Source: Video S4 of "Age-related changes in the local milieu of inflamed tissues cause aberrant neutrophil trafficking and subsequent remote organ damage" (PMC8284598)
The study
The authors use confocal intravital microscopy to film neutrophils interacting with venule walls in inflamed cremaster muscles of living, anaesthetised young and aged mice, and ask how age affects this.

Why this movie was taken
It illustrates a biotin-streptavidin labelling method for tracking neutrophils. Biotinylated anti-Ly6G antibody was given intravenously before 40 min of ischaemia; AF647-streptavidin was superfused over the muscle from the start of reperfusion. One post-capillary venule is filmed during reperfusion. Blue: GFP-bright neutrophil (Lyz2-EGFP-ki); green: endothelial cell junctions (anti-CD31); pink: streptavidin bound to biotin. The title card says aged Lyz2-EGFP-ki mouse; the caption says a chimera, young bone marrow in an aged host. A single neutrophil was isolated by software, so others are hidden; vessels are usually shown as lengthwise halves. Stacks were typically taken every 1 min; the movie covers 32 min. The clock appears to be h:min. Scale bar 8 µm in the last frame. The file opens with a title card.

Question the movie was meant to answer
Where does the neutrophil go relative to the endothelium, and what is its streptavidin signal over time?

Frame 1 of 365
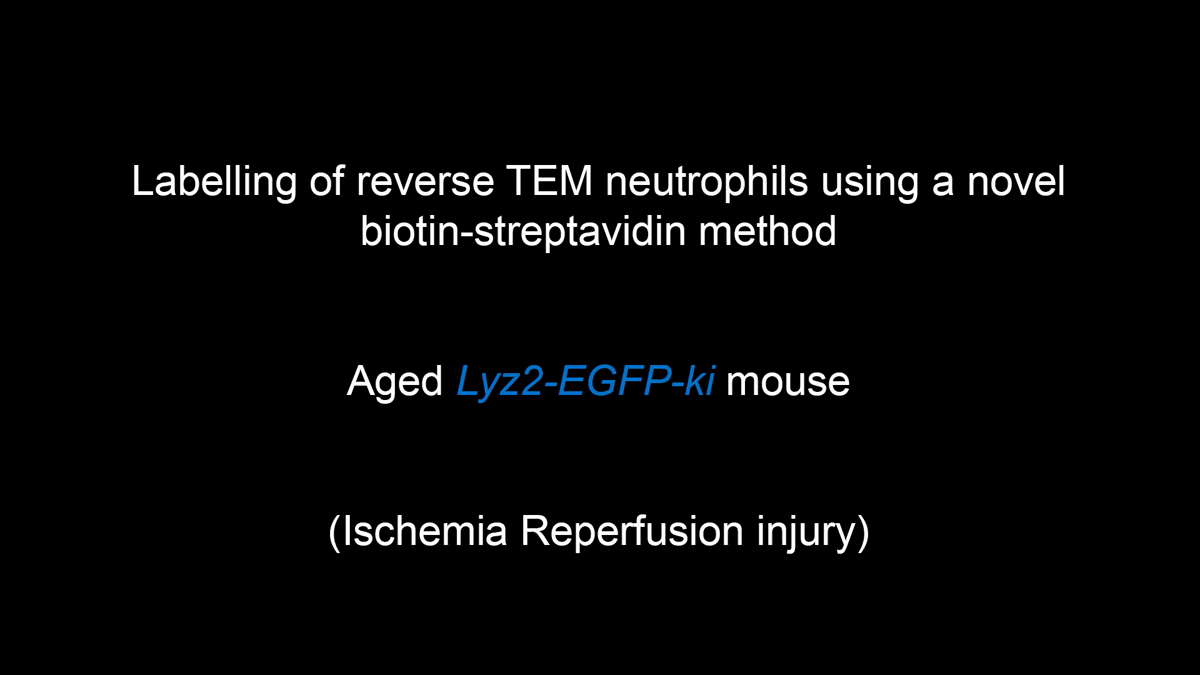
The system is a post-capillary venule in cremaster muscle, where neutrophils leave the blood during inflammation. Its wall is a thin endothelium joined at CD31-rich junctions, surrounded by pericytes and basement membrane that are not labelled here. In inflamed venules generally, ischaemia followed by reperfusion activates the endothelium. Neutrophils are captured by selectins, arrest through β2 integrins, crawl along the lumen and squeeze out, mostly between endothelial cells. Some turn back through the junction into the blood, which is reverse transendothelial migration (TEM), the behaviour this title card names.

The labelling exploits the barrier itself. Anti-Ly6G carries biotin onto neutrophils while they circulate, whereas streptavidin is applied from the tissue side. A neutrophil should therefore gain streptavidin mainly once it enters or crosses the wall, and should keep the mark if it returns to the lumen. Because reperfusion can make junctions leaky, some streptavidin might also reach cells still inside, so position relative to CD31 must be read alongside signal.

No tissue is visible yet: the card only announces an aged Lyz2-EGFP-ki mouse with ischaemia-reperfusion injury (the caption specifies young marrow in an aged host). The neutrophil's starting side and its initial streptavidin signal remain unknown.

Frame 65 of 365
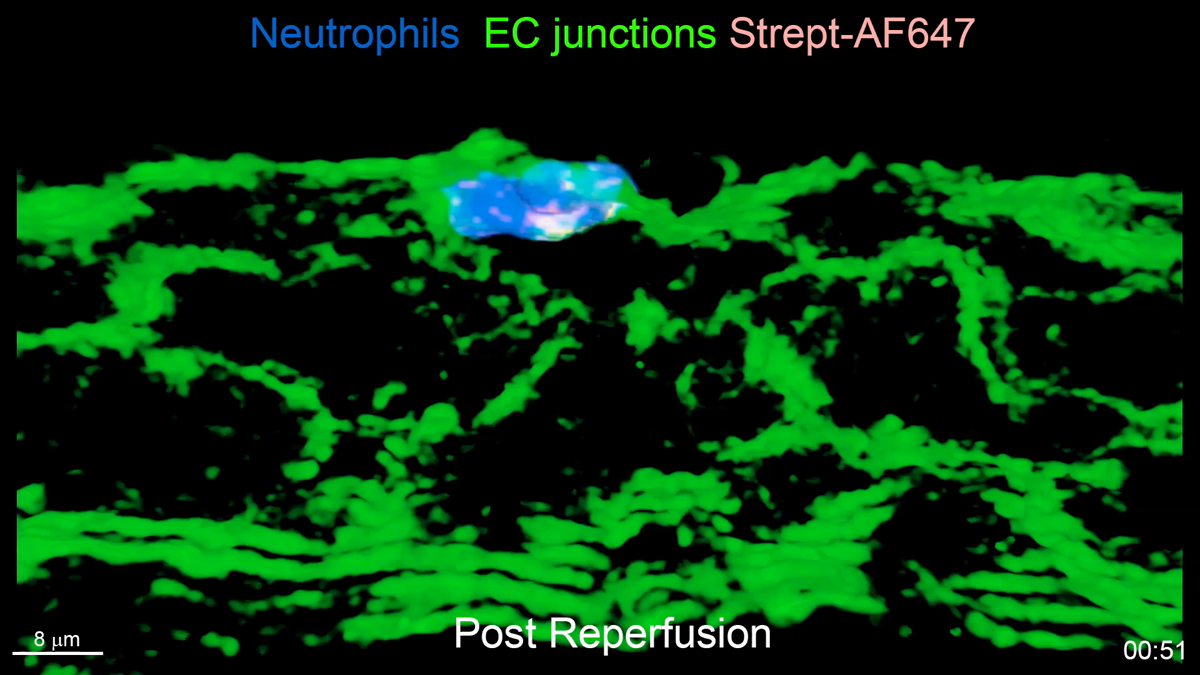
About 51 min into reperfusion by the movie clock, the neutrophil is lodged at the venule wall and already carries streptavidin. It lies stretched along the CD31-rich border, roughly 16 µm long, with part of its body apparently overlapped by junctional CD31. That fits a cell within or just beneath the endothelium, but one view cannot exclude a cell pressed against the luminal face.

Biotinylated anti-Ly6G on this cell has therefore met streptavidin from the tissue side, most simply because the cell has entered the wall; its entry was not seen, and leaked streptavidin remains possible. The label forms scattered spots and one dense patch on the side facing the vessel interior, rather than an even coat. Antibody and multivalent streptavidin probably cluster Ly6G, and membrane flow in a polarised cell may gather the clusters. Because label can move over the membrane, the patch does not show which side was exposed. Travel direction is still unknown.

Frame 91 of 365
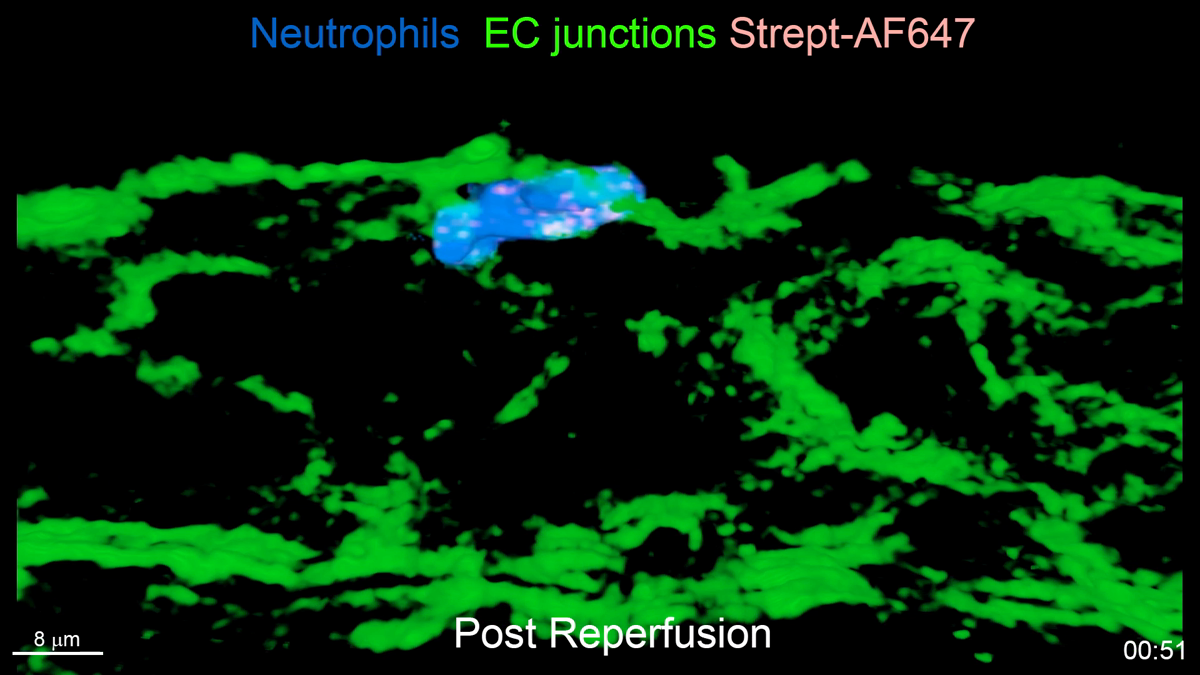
The neutrophil is reshaping at the wall while most of its body stays in place. One end now bulges as a rounded lobe, about 5 µm wide, past the CD31-rich border toward the vessel's midline, and the cell lengthens from roughly 16 to 19 µm. The opposite end remains beside the junctional strand, which partly overlaps it. Actin-driven protrusion with the rest of the cell still anchored would produce this shape. The lobe could be probing the lumen or spreading along the curved wall, and this view cannot separate the two, so it is not yet evidence of reverse TEM.

Streptavidin stays on the neutrophil, with scattered spots on the lobe and most label still on the anchored part, where the dense patch now looks more broken up. The clusters have probably shifted over the membrane.

CD31 also looks thinner and rearranged far from the neutrophil, which suggests vessel movement or a changed optical cut rather than junctions opened by this cell. The clock still reads 51 min, so the speed is uncertain.

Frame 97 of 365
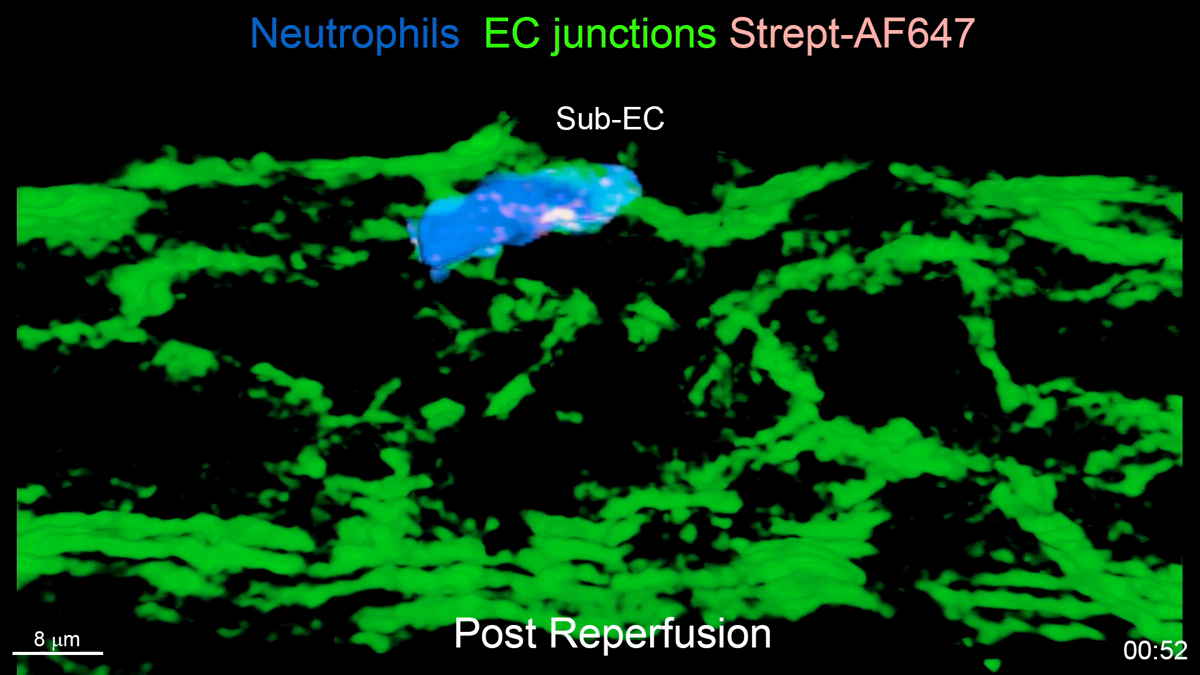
The neutrophil is polarising and extending along the wall beneath the endothelium. The authors now label it "Sub-EC", which supports the earlier reading that it lies between endothelium and surrounding wall layers and favours the lobe spreading along the wall over probing the lumen. As the clock moves from 51 to 52 min, that end advances about 2 µm and widens into a blunt, ragged front, while the opposite end barely moves. Actin assembly is probably pushing the front out before the rear releases.

Streptavidin is now sparse on this front, where scattered spots sat before, and concentrates mid-body and rearward, with a dense patch again. Rearward flow of cross-linked Ly6G would sort label this way, but some spots may simply have turned out of view. There is no clear sign of new labelling.

CD31 outlines look more continuous away from the neutrophil, so the earlier thinning there was probably not lasting junction loss.

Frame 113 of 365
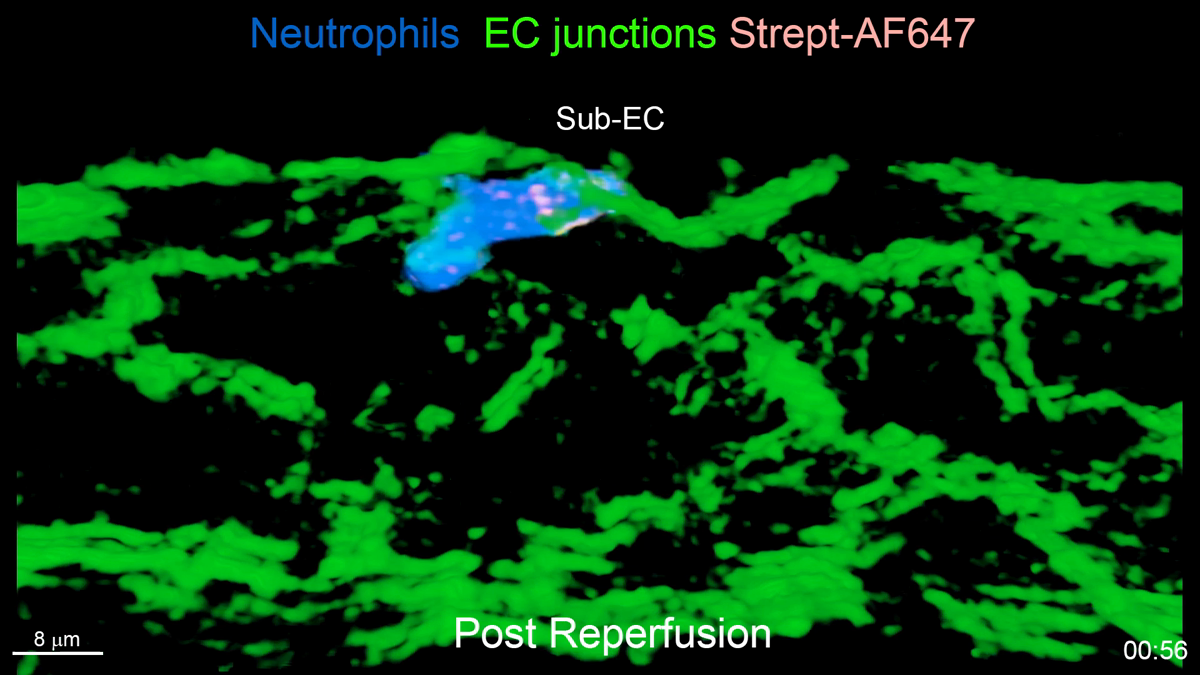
The neutrophil is probing rather than migrating steadily: its front pulls back and then pushes out again while its rear stays held at the junctional strand. By 53 min the ragged front has withdrawn about 4 µm and the cell is compact, so the advance described in the last note was temporary. From 54 to 56 min the front re-extends about 5 to 6 µm as a smooth, rounded lobe, aimed more toward the vessel's midline. Cycles of actin protrusion and myosin contraction probably drive this, perhaps as the cell tests for an exit.

CD31 crosses the rear but not the lobe. That does not place the lobe in the lumen, because CD31 here marks junctions and an endothelial cell body over it would be invisible. The authors still label the cell "Sub-EC".

The neutrophil keeps its streptavidin, concentrated toward the anchored rear with only small spots on the lobe, consistent with rearward sorting of clustered Ly6G. CD31 changes elsewhere fluctuate back and forth, giving no evidence of lasting junction opening.

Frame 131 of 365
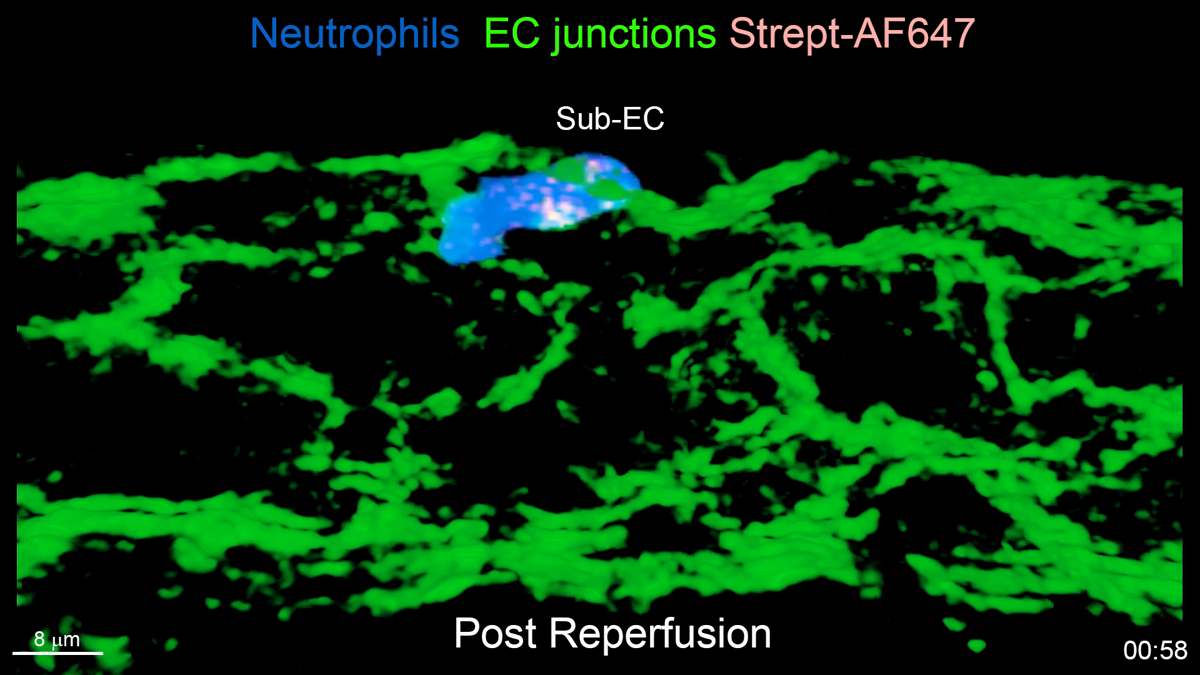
The neutrophil is still held beneath the endothelium and has not settled on a direction. By the second 56 min view it pulls back the lobe that was aimed toward the vessel's midline. By 57 min it is broad, with a blunt protrusion about 4 µm long at its opposite end. By 58 min that protrusion is gone, the cell is narrow again, and a lobe reaches toward the midline once more. Competing actin-rich fronts probably form and collapse while the cell searches for a way out, so "front" and "rear" in my earlier notes were only provisional.

CD31 no longer crosses the cell while it is broad, then overlaps it again at 58 min. The cell may have bulged briefly toward the lumen beside the junction, but a shift in the tissue or rendered depth would look the same, so this is not evidence of crossing.

Streptavidin persists throughout, densest from mid-body to the junctional end and sparse on both protrusions, as expected if fresh protrusions carry little clustered Ly6G.

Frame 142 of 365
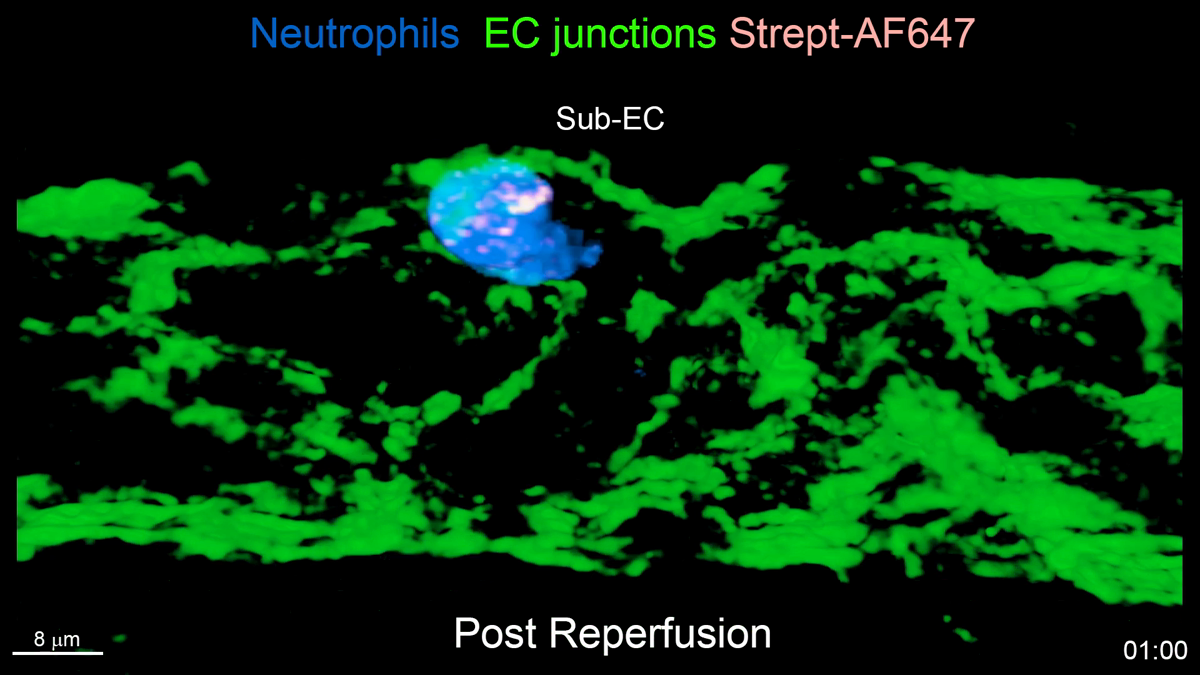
The neutrophil lets go of the junctional end that had held it and gathers into a rounder body. That end draws back about 4 µm by 59 min and roughly 8 µm by 1:00, leaving a cell about 11 µm across with a new ragged protrusion toward the vessel's midline. Myosin contraction and loss of adhesion probably freed the end, while actin built the new front.

At 59 min a small streptavidin-bearing piece of the cell shows beyond the outer edge of the CD31 strand, so the cell probably passes behind it, supporting "Sub-EC". By 1:00 no distinct CD31 strand crosses the body, which could mean it is bulging toward the lumen. However, CD31 signal still blends with about a quarter of the cell's visible face, as it did when the movie began, so the cell remains closely associated with the endothelium and crossing is not shown.

Streptavidin remains as scattered clusters and a dense patch on the body, with little on the new protrusion. The smooth, label-poor face at 59 min may be the rendered volume's cut surface, not membrane without Ly6G.

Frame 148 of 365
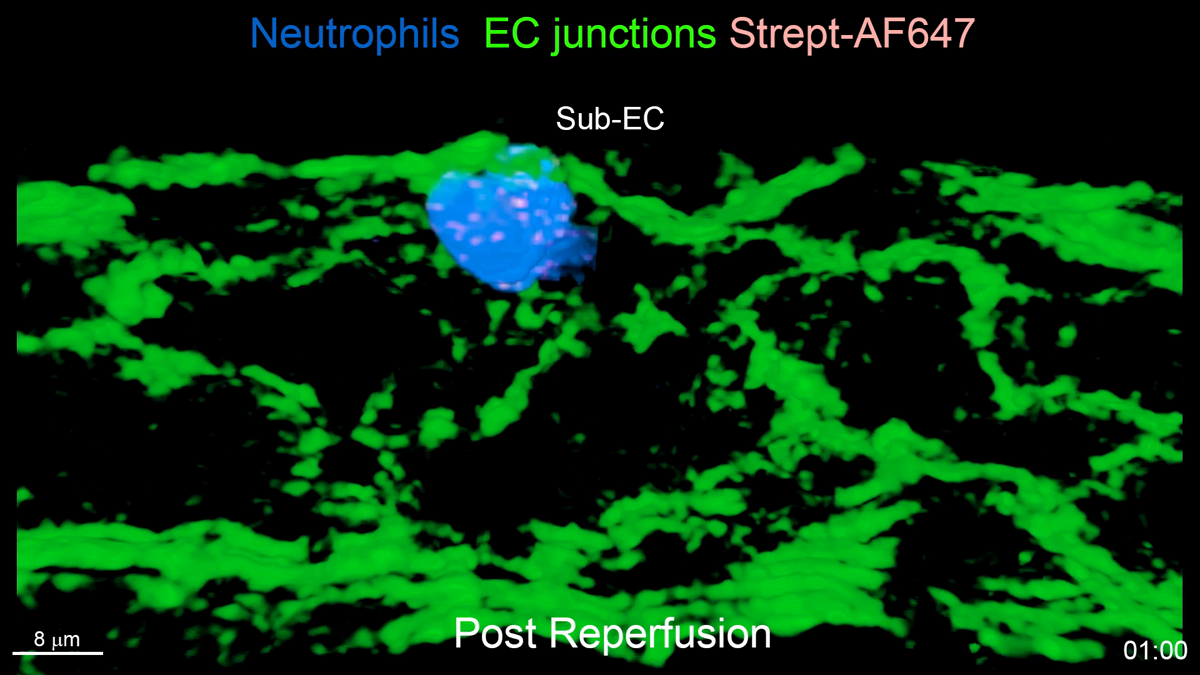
The neutrophil stays anchored at the same stretch of wall, compact and about 13 µm across, and pauses rather than advancing. CD31 again covers its outer end, where a small streptavidin-bearing part shows through and around the junctional strand, so part of the cell probably still reaches behind the junction. The rest of the body is now almost free of blended CD31 signal, as expected if the cell straddles the junction with its body bulging toward the lumen; a change in rendered depth could look similar. "Sub-EC" still stands as the authors' label. The protrusion remains as a short stub, but its straight edge looks like a rendering boundary, so I cannot say whether it is retracting.

The dense streptavidin patch is replaced by many separate spots across the body. Clusters of cross-linked Ly6G may have spread as the cell lost its polarity, but a different view of its surface could look the same; neither requires new label.

Far from the neutrophil, broad CD31 sheets now appear as narrower strands outlining endothelial cells. The whole wall shifts by more than 1 µm between these two views, so tissue movement or rendered depth is likelier than junction remodelling.

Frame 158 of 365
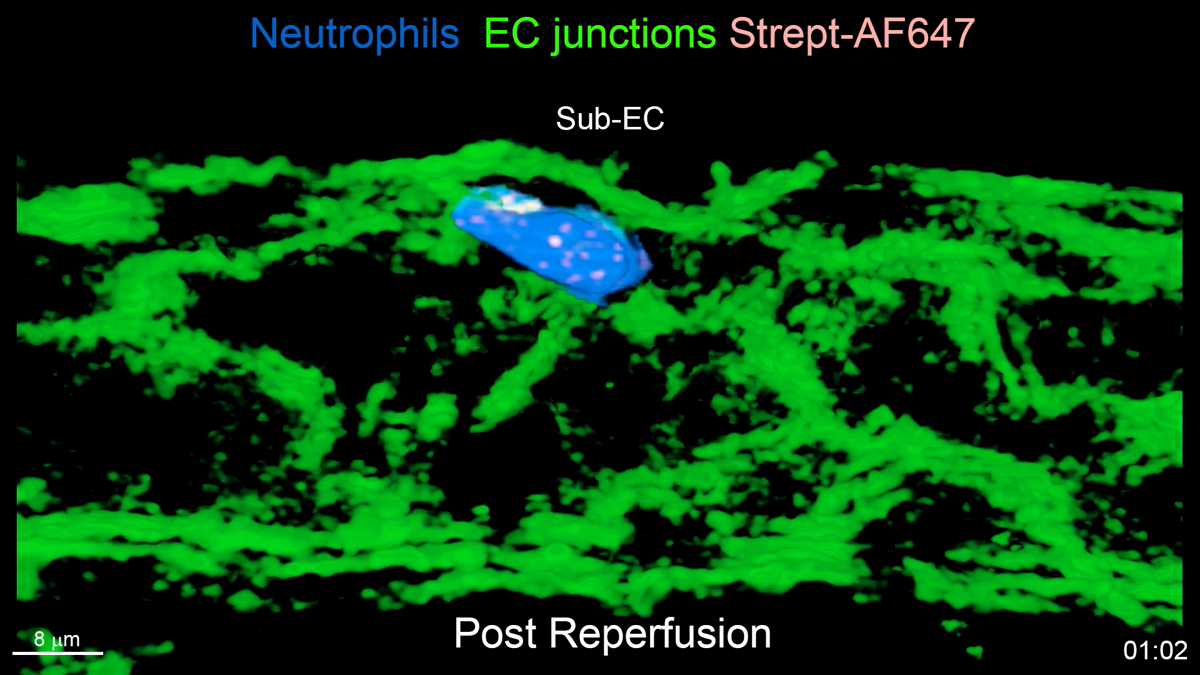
The neutrophil extends along the wall in a burst, takes most of it back, and in the same step its outer end comes away from the junctional strand. By 1:01 a lobe about 9 µm long extends beyond a narrow waist, stretching the cell to roughly 25 µm. By 1:02 the waist is gone and the cell is a smooth, slanted body about 19 µm long. The waist could mean squeezing through a tight gap, but no CD31-lined pore is visible around it, and a thin-necked protrusion looks the same.

CD31 now arches unbroken outside the cell, with a gap of 1 to 1.5 µm where the two had been in contact since 51 min, and CD31 signal blends with only a thin outer edge of the body. This is the first clear sign that the body has shifted toward the lumen, although the outer edge may still be held in the wall. The authors still label it "Sub-EC". CD31 broadens along the whole vessel at 1:02, probably a rendering change, but the gap is already present at 1:01. Passage through the junction itself is not seen.

Streptavidin persists as spots, with a bright patch re-formed at the outer, trailing end by 1:02. Clusters of Ly6G have probably regathered there, though fresh tissue-side labelling or overlap in depth could also brighten it.

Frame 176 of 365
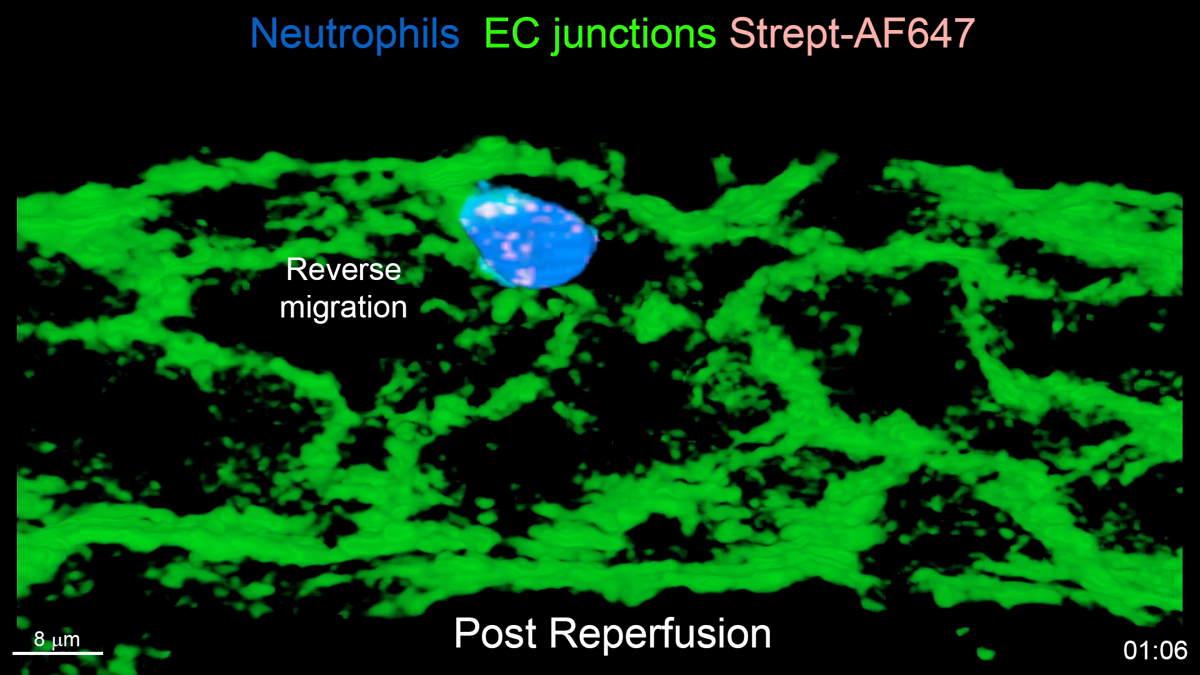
The neutrophil stops probing along the wall and rounds up as the authors' label changes from "Sub-EC" to "Reverse migration" at 1:04. Its far end draws back about 4 µm by 1:03 while the opposite end holds its place, and the cell shortens from about 19 µm to 13 µm by 1:06. Myosin contraction probably gathers the body before or during passage toward the lumen.

The outer end meets the CD31 strand again at 1:04, then a gap of almost 2 µm reappears by 1:06, with most of the body uncovered on the vessel-interior side and CD31 signal blending only with its outer edge. That fits a cell emerging through the endothelium with its rear still in the wall. The return to the strand at 1:04 shows that the shift is not yet steady, and no junctional pore is visible, so the crossing still rests partly on the annotation. In other inflamed venules, loss of junctional JAM-C favours reverse TEM (PMC4504024); this movie cannot test that.

The neutrophil keeps its streptavidin. Spots spread at 1:04, then gather toward the anchored side, probably as Ly6G clusters move, so the mark can follow the cell into the lumen.

